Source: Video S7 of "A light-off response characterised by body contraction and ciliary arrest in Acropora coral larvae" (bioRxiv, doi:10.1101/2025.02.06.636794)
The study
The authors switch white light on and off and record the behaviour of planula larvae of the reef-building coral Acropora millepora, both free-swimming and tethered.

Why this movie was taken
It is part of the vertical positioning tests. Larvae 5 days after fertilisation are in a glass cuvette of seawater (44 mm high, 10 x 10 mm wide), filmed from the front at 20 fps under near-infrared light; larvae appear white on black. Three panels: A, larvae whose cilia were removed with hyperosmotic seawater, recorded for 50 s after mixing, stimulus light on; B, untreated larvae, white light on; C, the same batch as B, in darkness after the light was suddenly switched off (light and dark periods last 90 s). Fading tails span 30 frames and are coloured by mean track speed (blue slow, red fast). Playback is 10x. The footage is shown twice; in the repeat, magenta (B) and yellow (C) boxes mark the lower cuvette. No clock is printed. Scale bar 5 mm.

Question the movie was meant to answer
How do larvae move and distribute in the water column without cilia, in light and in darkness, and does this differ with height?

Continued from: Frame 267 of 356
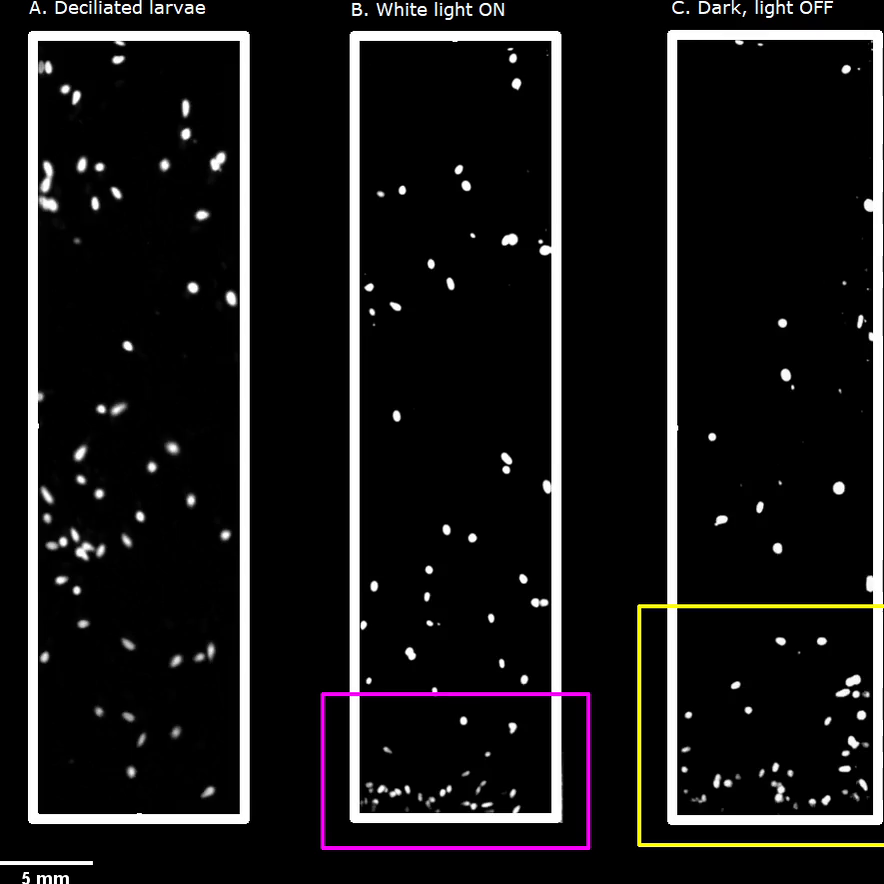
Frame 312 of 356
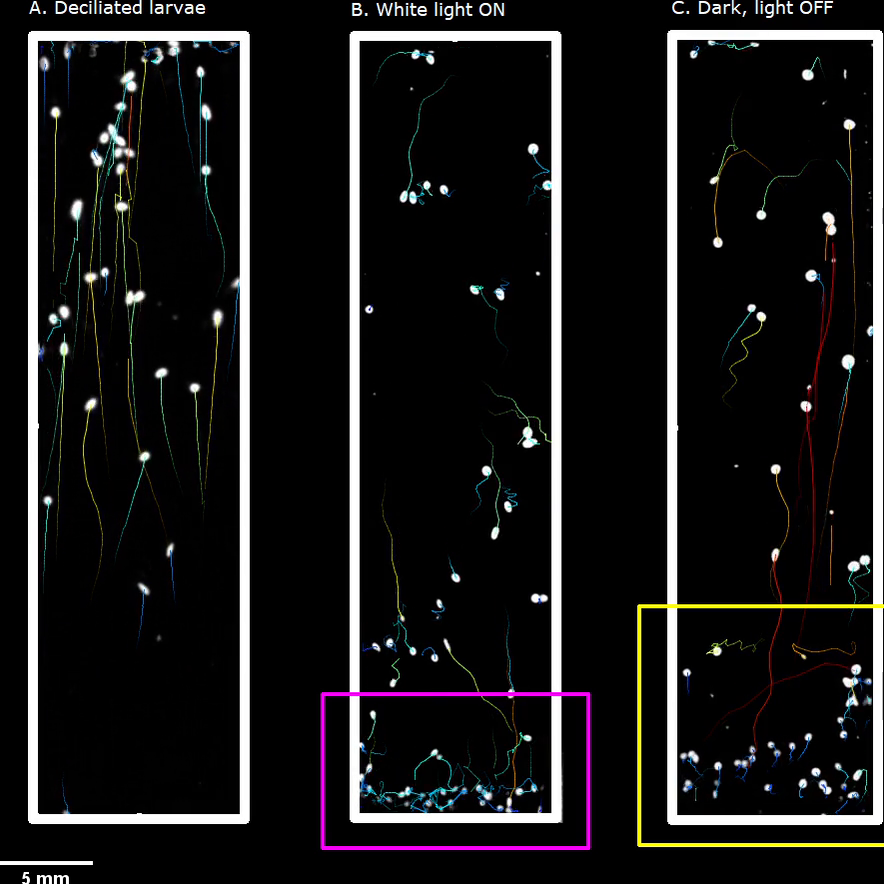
Watched side by side, the bottom groups show the effect of darkness most clearly. In light, larvae near the floor keep swimming: most bodies look elongated, their tracks tangle sideways, some arrive in steep dives, and the oblique climber leaves again. In darkness, most bodies become nearly round, early sideways runs give way to slow, short, steep tracks, and larvae lift about 1-2 mm into a looser layer. Loss of both the swimming shape and directed travel suggests two outputs of one light-off response, body contraction and weaker ciliary thrust, perhaps set off by photoreceptive cells, though no cilia are resolved. A comparable drop in swimming speed after sudden dimming is known in *Acropora tenuis* larvae, reaching its minimum after 30-40 s (PMC7572417).

These dark larvae lag behind their deciliated siblings, which again empty the lower column while many keep an elongated outline. Floating passively therefore does not by itself make a larva round. Residual beating could hold the dark larvae back, or hyperosmotic treatment could have made the deciliated ones more buoyant.

Higher in the dark column, specks rise beside the fast, mostly round climbers while two larvae descend opposite. Circulating water probably contributes, so speed alone does not prove upward swimming. The coiling and zigzagging larvae remain better evidence of active cilia.

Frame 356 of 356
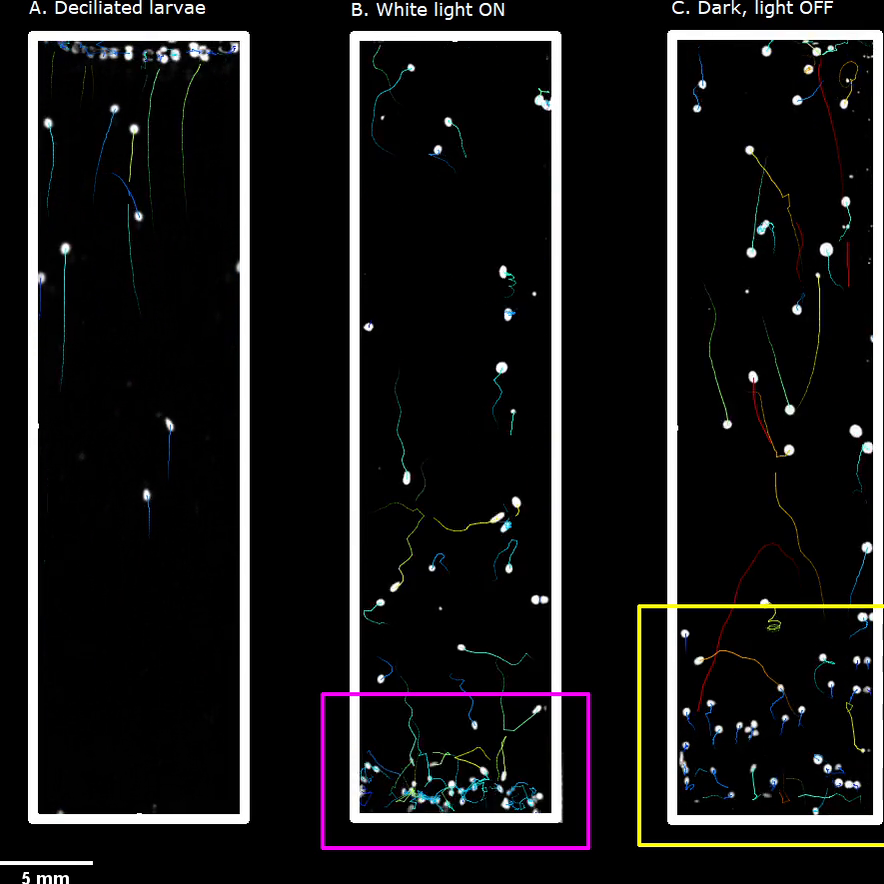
The movement response to darkness depends on where a larva is in the column, while rounding of the body does not. By the end most dark larvae at every height are nearly circular, whereas many light larvae, especially the fast swimmers, remain elongated. Near the floor, most dark larvae keep lifting slowly and almost straight up, gaining about 1-2 mm, while in light their counterparts stay packed and tangle sideways. This fits contracted larvae whose ciliary thrust has weakened or no longer points down, leaving mild buoyancy to raise them. A few dark larvae still run along the floor, so the slowing is not universal.

Higher up, dark larvae travel both ways: several descend, one slender larva arcs over and dives back fast, and the zigzagger coils upward. These sharp turns still indicate beating cilia, but specks rising and sinking alongside show that shared flow probably carries many of the straighter movers. In light, one larva again dives about 16 mm, while its deciliated siblings pack under the surface.

Light thus probably sustains the active swimming that keeps bottom larvae low. Slowing when light fades might keep larvae out of shade too dark for the adult coral; simulations of the similar response in *A. tenuis* gathered larvae in lighter areas (PMC7572417). Its benefit here is a guess. This is a replay, so it adds no independent evidence, and ciliary beating itself remains unseen.

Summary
An *Acropora millepora* planula sets its depth by ciliary swimming working with or against its own buoyancy, which probably comes largely from stored lipid. Without cilia, most larvae floated. Over the 50 s deciliated recording (frames 1-90, about 0.55 s per frame), they cleared much of the lower column by frame 46 (about 25 s) and packed under the surface by frame 90, though one sank.

In light (frames 91-179), intact larvae made wavy dives, looped or crossed the cuvette, with the faster swimmers mostly elongated. They exchanged with a crowded, active layer near the floor, and the upper half fell from about 15 larvae to 10.

After light-off (frames 180-266), most larvae at all heights rounded up within about 10-20 frames. Bottom larvae lost most sideways swimming and then rose slowly and steadily, about 2 mm in each half of the clip. Higher up, larvae travelled fast in both directions, partly with moving water, and the upper half grew from about 7 to nearly 20. Body contraction with weakened or redirected ciliary thrust probably lets buoyancy lift the bottom group. With no clock, each intact clip could cover about 50 s at the deciliated rate or nearly the full 90 s period. Frames 267-356 replay the same recordings.

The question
Partly answered. Without cilia, most larvae rise passively and gather at the surface (frames 46 and 90). In light, larvae swim actively at all depths and remain most crowded near the floor (136 and 179). In darkness, bodies round up throughout the column and the distribution shifts upward, but movement differs with height: bottom larvae mostly drift up slowly, while many higher larvae move fast, up or down (225 and 266; side by side in 312 and 356).

The contrast near the floor is clear. The cause of the fast movement higher up is not: specks rise along one side and sink on the other, and most fast movers there are round, so flow probably carries many of them. Tight loops, zigzags and a fast arc show that some still swim. Unequal starting distributions, one trial per condition and unseen cilia also limit the answer.

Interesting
1. Deciliated larvae rise at different speeds, and at least one sinks. Lipid reserves may vary between siblings, giving some a built-in bias toward dispersal or the bottom. The variation is clear; its cause is uncertain, and specks sinking among the larvae show that local flow contributes. Measure size and lipid in sorted floaters and sinkers, including larvae immobilised without hyperosmotic treatment.

2. Bottom larvae in darkness rise at only about an eighth of the typical deciliated speed per frame, a gap too large for the timing uncertainty to explain. Residual beating may oppose lift, or heavier larvae may gather low. I am fairly sure of the speed difference, unsure of the reason. Image cilia at high speed through light-off, then compare passive rise of larvae collected from the bottom and top, with tracer particles to subtract flow.

3. Larvae round up in darkness at all heights, yet some still coil or zigzag. Contraction and ciliary slowing may be two loosely linked outputs of one light response: muscle could change shape everywhere while cilia slow mainly near surfaces. The rounding is clear; the loose link is a guess, since flow hides which upper larvae still swim. Track shape and flow-corrected speed of the same individuals across repeated light switches, starting them at different heights.

